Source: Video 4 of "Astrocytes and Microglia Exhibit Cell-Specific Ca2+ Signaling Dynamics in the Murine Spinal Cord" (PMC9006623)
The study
The authors record calcium signals without applied stimulation in astrocytes and microglia of the mouse spinal cord, in acute slices (ex vivo) and through a chronic window in anaesthetised animals (in vivo), and compare cell types, regions and preparations.

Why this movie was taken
It is an example recording of microglia in dorsal white matter of an acute slice; the printed label reads "Microglia WM ex vivo (d0)". The mice are CX3CR1-CreERT2 x Rosa26 GCaMP3 reporter, given tamoxifen at 10 weeks and imaged about 2 weeks later, so microglia express the cytosolic calcium sensor GCaMP3 (brighter when calcium rises). Longitudinal slices, 250 µm thick, perfused with carbogenated aCSF; two-photon microscopy, 890 nm excitation. Single panel, one channel in false colour; the colour scale is not given, but appears to run from dark blue (dim) through green and yellow to white (bright). The printed clock runs from 00:00 to 03:37 min over 125 frames, about 1.75 s apart. Scale bar 20 µm.

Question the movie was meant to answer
What do microglia look like in the slice, and does their GCaMP3 signal change over time, and if so where and how often?

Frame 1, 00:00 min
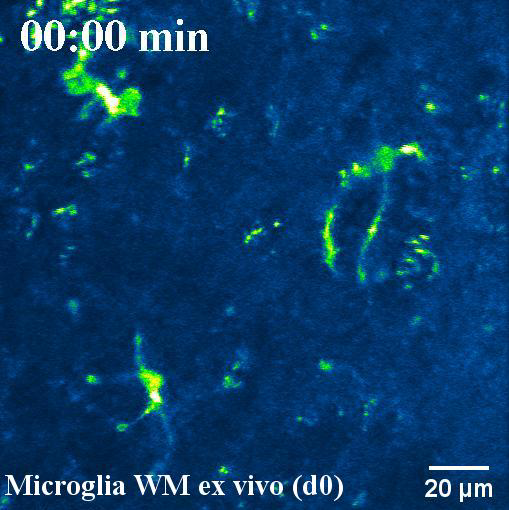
Microglia, the resident immune cells of the spinal cord, sit here among the myelinated axon bundles of dorsal white matter. They normally survey the tissue with fine processes. From other work, their calcium can rise when receptors, such as P2Y receptors sensing ATP or ADP from stressed cells, trigger release from the endoplasmic reticulum, or when calcium enters across the plasma membrane. Resting microglia in intact tissue often show few such events, but slicing cuts axons and cells, so damage signals could raise activity. With no stimulus applied, the recording asks whether GCaMP3 rises on its own, and whether it does so in somata or in single processes.

At the start, the microglia still have bodies and processes. One cell has a soma about 8 µm wide, short thick arms and a thin process roughly 40 µm long; another parallel stretch nearby probably belongs to it. A second cell is elongated with several slender branches, and a third looks thick and lobed, perhaps reactive. Small isolated spots are probably processes crossing the focal plane, debris or autofluorescent granules. GCaMP3 signal is uneven within cells, but one frame cannot separate high calcium from thicker cytoplasm, more sensor or autofluorescence; only change over time can.

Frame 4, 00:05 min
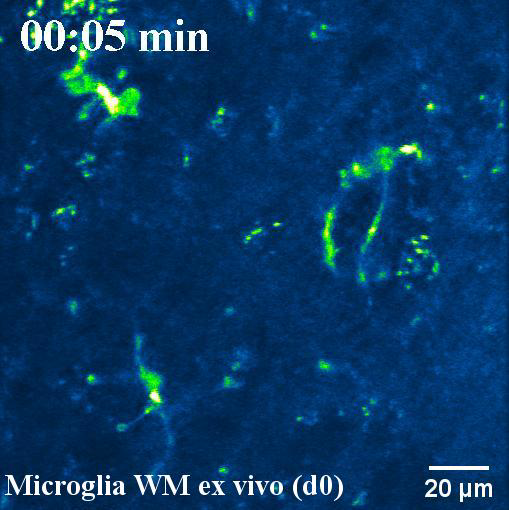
The elongated, branched microglial cell probably starts the recording in the last part of a cell-wide calcium rise, while the other two cells stay quiet. Its upper soma loses about a third of its GCaMP3 signal over these five seconds, fast at first and then levelling off. The upper process, the base of the lower process and the bulb on the short side branch dim with it, whereas the other two cell bodies lose only about 5%. A drop shared by soma and processes of one cell argues against a general loss of excitation or a shift of the whole slice. It fits calcium being returned to the endoplasmic reticulum by SERCA pumps or pushed out across the plasma membrane. No rise was seen, so a focus change confined to this cell remains possible.

The brightest spot next to this soma persists, though it is near the top of the display range, which could hide a change. No process visibly extends or retracts, and no calcium wave travels along one. The unchanging small spots fit static fragments or autofluorescent granules better than active processes.

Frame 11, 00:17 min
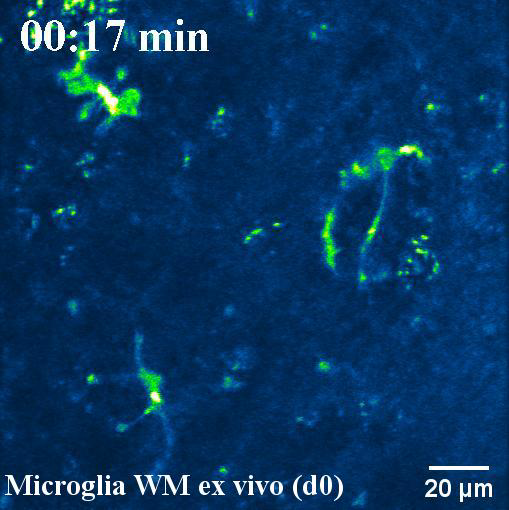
The microglia stay quiet through these twelve seconds: no soma shows a GCaMP3 rise and fall, and no calcium wave runs along the long thin process or the parallel stretch beside it. The elongated, branched cell finishes its decline, losing roughly another tenth of its somatic signal before levelling off, with no second rise. Cytosolic calcium is therefore probably near its resting level, with SERCA and plasma membrane pumps balancing leak, and any damage signals left by slicing are not driving frequent events in these cells.

The lobed cell's lower short arms look slightly clearer by the end, while a few isolated spots elsewhere fade. Small opposite changes in unconnected structures fit a slight focus shift or slow process movement better than calcium signalling. They are much smaller than the earlier drop in the elongated cell, which still looks like the decay of a calcium rise. The main arms hold their shape, though twelve seconds is short for judging microglial process movement, which usually unfolds over minutes.

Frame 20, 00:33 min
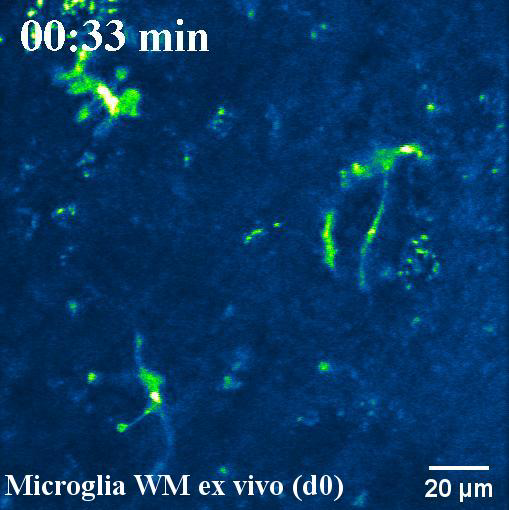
Microglial somata stay quiet for another sixteen seconds, but slow, local changes appear at the ends of two processes. In the elongated, branched cell, the bulb-shaped tip of one short side branch gains GCaMP3 signal gradually and is still bright at the end, while the soma it joins barely changes. This could be a calcium rise confined to the tip, where a thin neck can limit diffusion to the soma. But calcium transients usually peak and decay, and this one has not, so cytoplasm filling the tip or the tip moving into focus is equally plausible.

In the cell with the long process, the small swelling at the far end fades while the shaft just above it becomes more even. Probably the tip is remodelling or leaving the focal plane, since no wave travels along the shaft. One lobe of the thick cell also dims at its outer edge, which fits slow process movement or focus drift better than coordinated calcium signalling.

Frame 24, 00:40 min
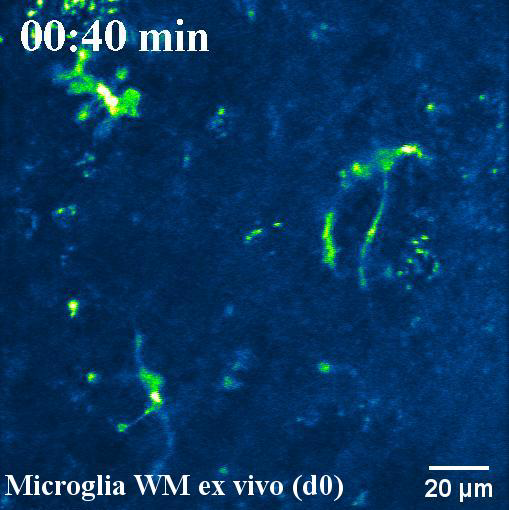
A small microglial structure about 25 µm from the upper process of the elongated, branched cell probably starts a local calcium rise at the end of this interval. Its GCaMP3 signal is still low at 00:38, then more than doubles within one frame, under two seconds, and outshines the nearby soma. Neighbouring spots and all three large cells show no matching jump, so a focus shift of the whole slice is unlikely. Such speed fits calcium release from the endoplasmic reticulum or entry through membrane channels, though a fragment moving into the focal plane is still possible until a decay is seen. A very faint twig runs from the forked upper process of the elongated cell toward this structure, so it is probably the swollen ending of one of that cell's own branches. I was too quick to group all the small spots with inert debris.

The bulb-shaped tip of the elongated cell's side branch now dims a little while its soma holds steady. That modestly favours a slow, local calcium rise, but tip movement or focus could do the same.

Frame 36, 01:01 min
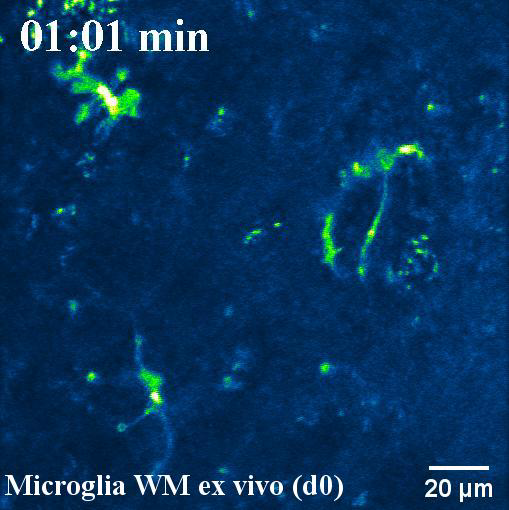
Two endings near the elongated microglial cell complete local calcium rises while its soma holds steady. The small structure beyond the upper process remains bright at 00:43, has fallen by 00:47 and stays low, an event of roughly 5 to 9 seconds with no matching change in neighbouring spots. This return to baseline strengthens the case for calcium entry or store release followed by pump clearance, though a fragment briefly crossing focus is not fully excluded.

As that signal falls, the side-branch bulb climbs from 00:42 to a peak near 00:49, gaining about 75%, then decays over some twelve seconds to its early level by 01:01. The slight dimming I noted at 00:40 was therefore not the start of its decay. The bulb does not move sideways and only a weak rise appears in the adjoining neck, which favours a compartmentalised calcium transient over tip movement, although movement in depth cannot be excluded.

The long process regains a swelling near its far end over many seconds while its tip draws back by about 3 µm, and the parallel stretch shows a short side spur. The lobed cell's outer arms also brighten gradually. These slow changes fit process remodelling or focus drift better than a spreading calcium wave.

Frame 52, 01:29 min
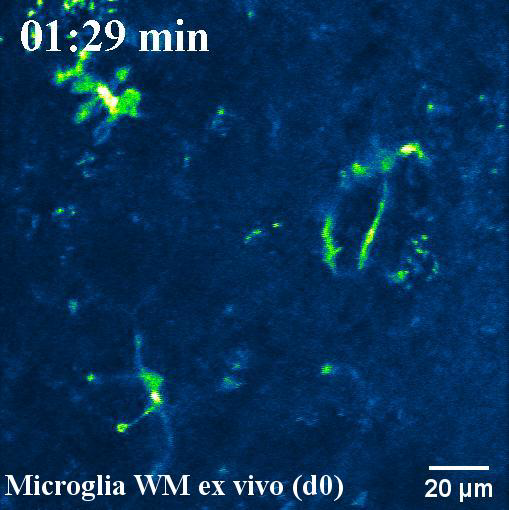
The visible shaft of the long microglial process undergoes the first process-wide calcium rise of the recording. GCaMP3 signal builds from about 01:18, jumps to a peak near 01:27 along some 18 µm of shaft, up to half again its earlier level, and is already falling by 01:29. All parts peak in the same frame and the parent soma does not brighten, so the calcium came up nearly together along the shaft or faster than the sampling could follow. Store release or membrane entry along the process could do this. At the same time its tip retracts by about 4 µm, so some cytoplasm may be drawn back into the shaft, but retraction is gradual and does not explain the sudden peak.

In the elongated cell, the side-branch bulb brightens briefly at about 01:05, falls, climbs slowly and then jumps by about 60% between 01:25 and 01:29, while its soma holds steady. Repeated, compartmentalised calcium rises fit this best, since the bulb stays in place. A faint process joins this cell to a spot about 20 µm to its side, so that spot is probably one of its own process tips rather than debris.

The soma of the cell with the long process dims slowly, without a transient. A patch at the edge of the nearby speckled cluster also brightens slowly, perhaps another process entering the plane.

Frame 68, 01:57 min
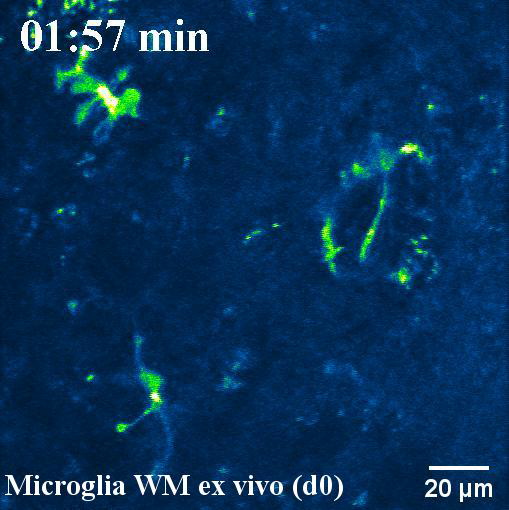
The calcium rise in the long microglial process ends in the first few seconds of this interval, and somata then stay without transients. GCaMP3 signal along most of the shaft is back near its earlier level by about 01:32, a decay fast enough for pump clearance, while the upper shaft near the soma remains raised and the far end goes dark. The tip retracts another 1.5 to 2 µm and stops near 01:45, which supports slow withdrawal, probably through cytoskeletal remodelling.

One distant process tip, nearly 60 µm from the elongated cell, loses its signal steadily from about 01:38 and is almost gone by 01:57, although the faint process beside it remains. A decline over more than fifteen seconds, with no rise before it, fits withdrawal or loss of focus at least as well as calcium clearance.

The patch by the speckled cluster brightens further without decaying, more like a process moving into the plane than a brief transient. The elongated cell's bulb stays raised but fluctuates, dipping and recovering over about ten seconds at a time, while the faint link to its side spot fades.

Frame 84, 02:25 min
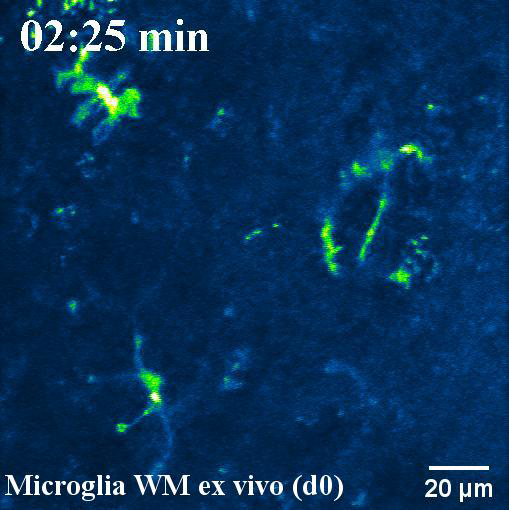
The small microglial structure beyond the elongated cell's upper process probably undergoes a second local calcium rise. Its GCaMP3 signal is low at 02:11, high at 02:16 to 02:20, and back near baseline by 02:25, while the somata and neighbouring spots do not follow. It reaches only about 40% of the first rise. Recurrence in place roughly 95 seconds after the first transient, with a similar duration, favours repeated calcium entry or store release followed by pump clearance over a chance passage of debris. A tip moving repeatedly through focus remains possible.

The elongated cell's side spot dims over about twenty seconds from 02:02, continuing a decline that began earlier, and the thin process joining it to the soma can still be made out. The spot is probably a process tip, now losing calcium or cytoplasm, or slowly leaving focus.

The patch by the speckled cluster broadens and the lobed cell's thinner arms dim slowly, fitting process movement or focus drift. Activity therefore still appears sparse and confined to processes.

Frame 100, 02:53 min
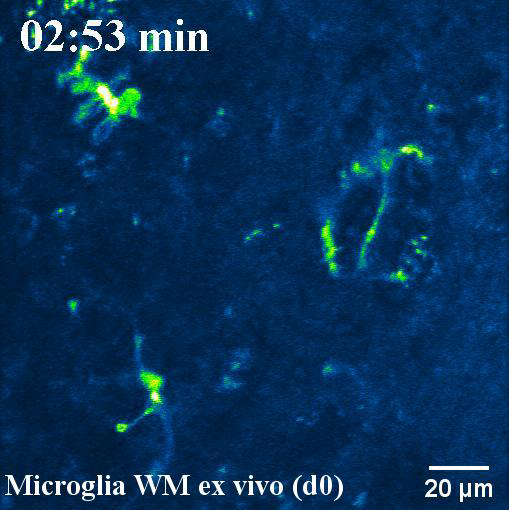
The small microglial structure beyond the elongated cell's upper process fires a third time, with the strongest and longest local calcium rise so far. Its GCaMP3 signal climbs from 02:25, stays high from about 02:31 to 02:41 with a peak near 02:36, drops by 02:44, rebounds at 02:48 and is near its starting level by 02:53. The rebound suggests a second, smaller release or entry event before pumps finished clearing the first. No nearby soma follows, though a tip crossing focus is still possible.

As it falls, the elongated cell's side-branch bulb jumps by about 80% within four seconds, peaks at 02:43, and loses much of that by 02:48. The bulb and this structure are probably separate branch endings of the same cell, so calcium can rise in one ending without the others. The upper soma of this cell brightens slowly by about a tenth, with no sharp transient.

The distant tip that nearly vanished at 01:57 slowly regains signal, so that loss was not permanent withdrawal. The patch by the speckled cluster shrinks as a faint process appears beside it, supporting a moving process rather than debris. The long process stops shortening and re-extends by about 2 µm while the bright part of its upper shaft fades, probably through cytoplasmic redistribution or a focus shift.

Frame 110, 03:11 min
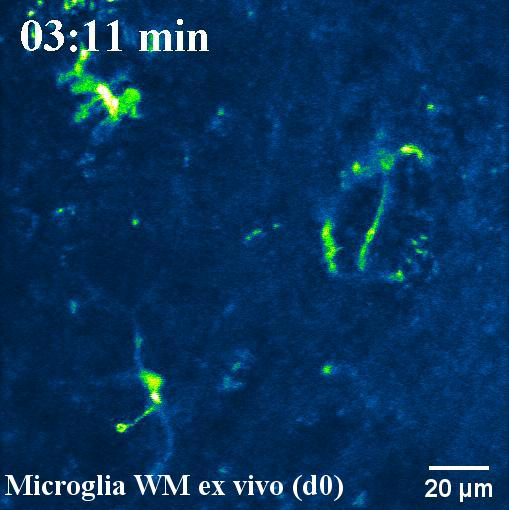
Microglial processes show two kinds of change while somata have no sharp transient. In the long process, GCaMP3 signal in the last few micrometres rises from about 03:04, peaks at 03:07 and is falling by 03:11, while its soma does not follow. This is probably a local calcium rise at the tip. The side-branch bulb of the elongated cell also brightens and dims repeatedly, with peaks near 03:00 and 03:07, and its fixed position favours calcium fluctuations over movement.

The structure beyond the elongated cell's upper process only finishes its earlier decay, reaching baseline by about 03:00, with no new event. Farther out in the same direction, another small spot brightens steadily through the whole interval. Such a slow ramp looks less like a calcium transient and more like a process tip growing or settling into the focal plane.

The distant tip, nearly 60 µm away, also keeps brightening slowly, and the elongated cell's upper soma holds a slowly raised level. These unsynchronised changes argue against drift of the whole slice as the single cause.

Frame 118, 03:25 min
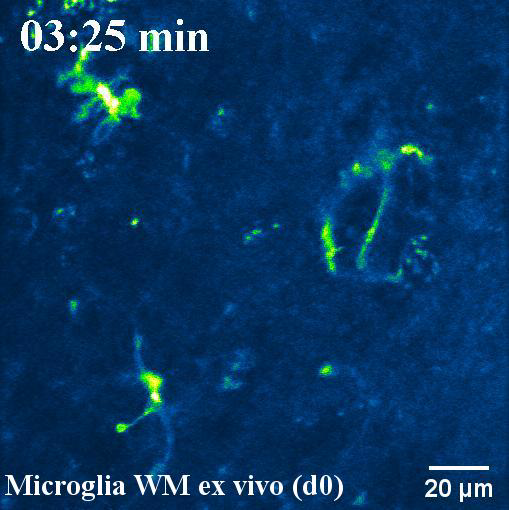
Process activity stays local. The tip of the long process completes its calcium rise, dimming to near its previous level by about 03:16 while its outline persists, so clearance rather than withdrawal probably explains the fall. Rise and decay together took roughly ten seconds.

The far spot beyond the elongated cell's upper process brightens further at the same slow pace, which fits a tip entering focus or growing better than a calcium transient. The structure nearer that process shows only a weak rise near the end. The bulb keeps fluctuating, with another peak near 03:21 and a partial fall by 03:25. The elongated cell's upper soma is now about 40% above its level in the first minute after a steady climb of about a minute; this could be a slow calcium rise or gradual thickening or focus change, but it is not a sharp somatic transient.

A faint strand between the parallel stretch and the neighbouring soma, visible since the start, is slightly clearer, supporting the idea that they are one cell. An isolated spot above that soma fades from about 03:20.

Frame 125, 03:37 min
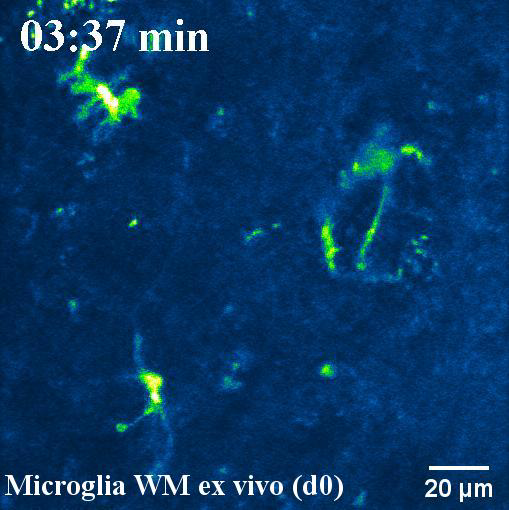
Calcium probably rises in or beside two microglial cell bodies as the recording ends. In the elongated cell, the base of the lower process, where it joins the soma, gains about half its GCaMP3 signal between 03:31 and 03:35 and is already falling by 03:37, while the upper soma reaches its highest level since the start. In the cell with the long process, the soma begins to brighten at 03:35 and by 03:37 its patchy signal fills the cell body, with about 40% more at its centre in the last two frames. Store release could act this fast. The other cell bodies, arms and background show no comparable jump in that last frame, which argues against a shift of the whole slice, but a local focus change is possible and the recording ends before any decay.

The elongated cell's bulb dims steadily from about 03:28 while the soma beside it brightens, again showing that the two compartments can change separately. The long process regains its end swelling from about 03:28, so the earlier dimming was not lasting withdrawal. The far spot beyond the elongated cell's upper process stays bright.

Over the whole recording, these microglia show sparse, mostly unsynchronised changes in small process endings, one brief rise along a whole stretch of process, a few near somata, and no visible travelling wave.

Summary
Microglia survey the dorsal white matter with fine processes, and other work shows that receptor-triggered store release or calcium entry can raise their cytosolic calcium before pumps restore it. In acute brain slices, spontaneous transients were about five times more frequent in single microglial processes than in somata (PMC10791787). This recording shows the same bias. Without stimulation, three main cells kept mostly quiet somata for over three minutes, while small endings changed repeatedly.

One small structure, probably a branch ending of the elongated cell, rose and fell at 00:40–00:47, 02:15–02:25 and 02:27–02:53, the last with a rebound at 02:48. The bulb on that cell's side branch peaked near 00:49 and 02:43 and fluctuated between. The long process brightened along some 18 µm of shaft at 01:27, and at its tip at 03:07. No wave could be followed along a process.

Somatic changes were fewer. The elongated cell lost about a third of its upper somatic signal in the first seconds, regained it slowly from about 02:25, and brightened at the base of its lower process at 03:33–03:35. The soma bearing the long process brightened in the last frames.

Shape changed more slowly. The long process shortened by about 9 µm between 00:33 and 01:45, then regained 2 to 3 µm. The lobed cell rearranged its outer arms. Both fit surveillance, with focus drift contributing.

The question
The movie answers this partly. These microglia range from elongated with slender branches, through a cell with a long thin process, to a thick, lobed form. GCaMP3 signal does change, mainly in process endings, once along a process shaft, and rarely in somata. About eight rises with at least a partial decay can be picked out in three and a half minutes, most of them in or beside the elongated cell and none clearly in the lobed one, too few for a reliable rate per cell. The clearest evidence is at 00:38–00:47, 01:18–01:32 and 02:25–02:53. The 03:37 somatic rise remains unresolved because no decay was recorded. Slow ramps, such as the far spot that brightens through the last minute, are more likely process movement or focus. One plane and one channel cannot fully separate calcium from movement, thickness or depth.

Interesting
The elongated cell's side-branch bulb brightened and dimmed several times without moving sideways, while its soma barely followed. A thin neck could isolate tip calcium, making the bulb its own signalling compartment, though movement in depth or refilling fits too. Confidence is moderate. Co-expressing a calcium-insensitive fluorophore and imaging fast z-stacks would separate these.

The long process brightened along its shaft at 01:27 while it was retracting, and its tip flashed at 03:07 after it had re-extended. In mouse cortex under anaesthesia, calcium activity was instead highest in extending processes and much lower in retracting ones (PMC7402678). Here the link may be chance, or calcium may help remodel the cytoskeleton in white matter too. Confidence is low. Many processes tracked in volume with calcium would test whether transients predict the direction of movement.

The lobed cell shows a small loop-shaped arm ending, dim inside, through much of the recording. It could be a phagocytic cup around myelin or axon debris left by slicing, or just a curled process. Confidence is low. Myelin dye and a lysosomal marker such as CD68 would test it.

A faint process appears between the parallel stretch's end and the speckled cluster, first beside the stretch by about 01:15 and then toward the cluster from about 02:20, and is clearest at 03:37, after a patch at the cluster brightened and dimmed. A microglial process may be contacting debris or another cell. An appearance is certain but growth is not. Volumetric imaging with P2Y12 blockade would show whether it extends and whether ATP or ADP guides it.

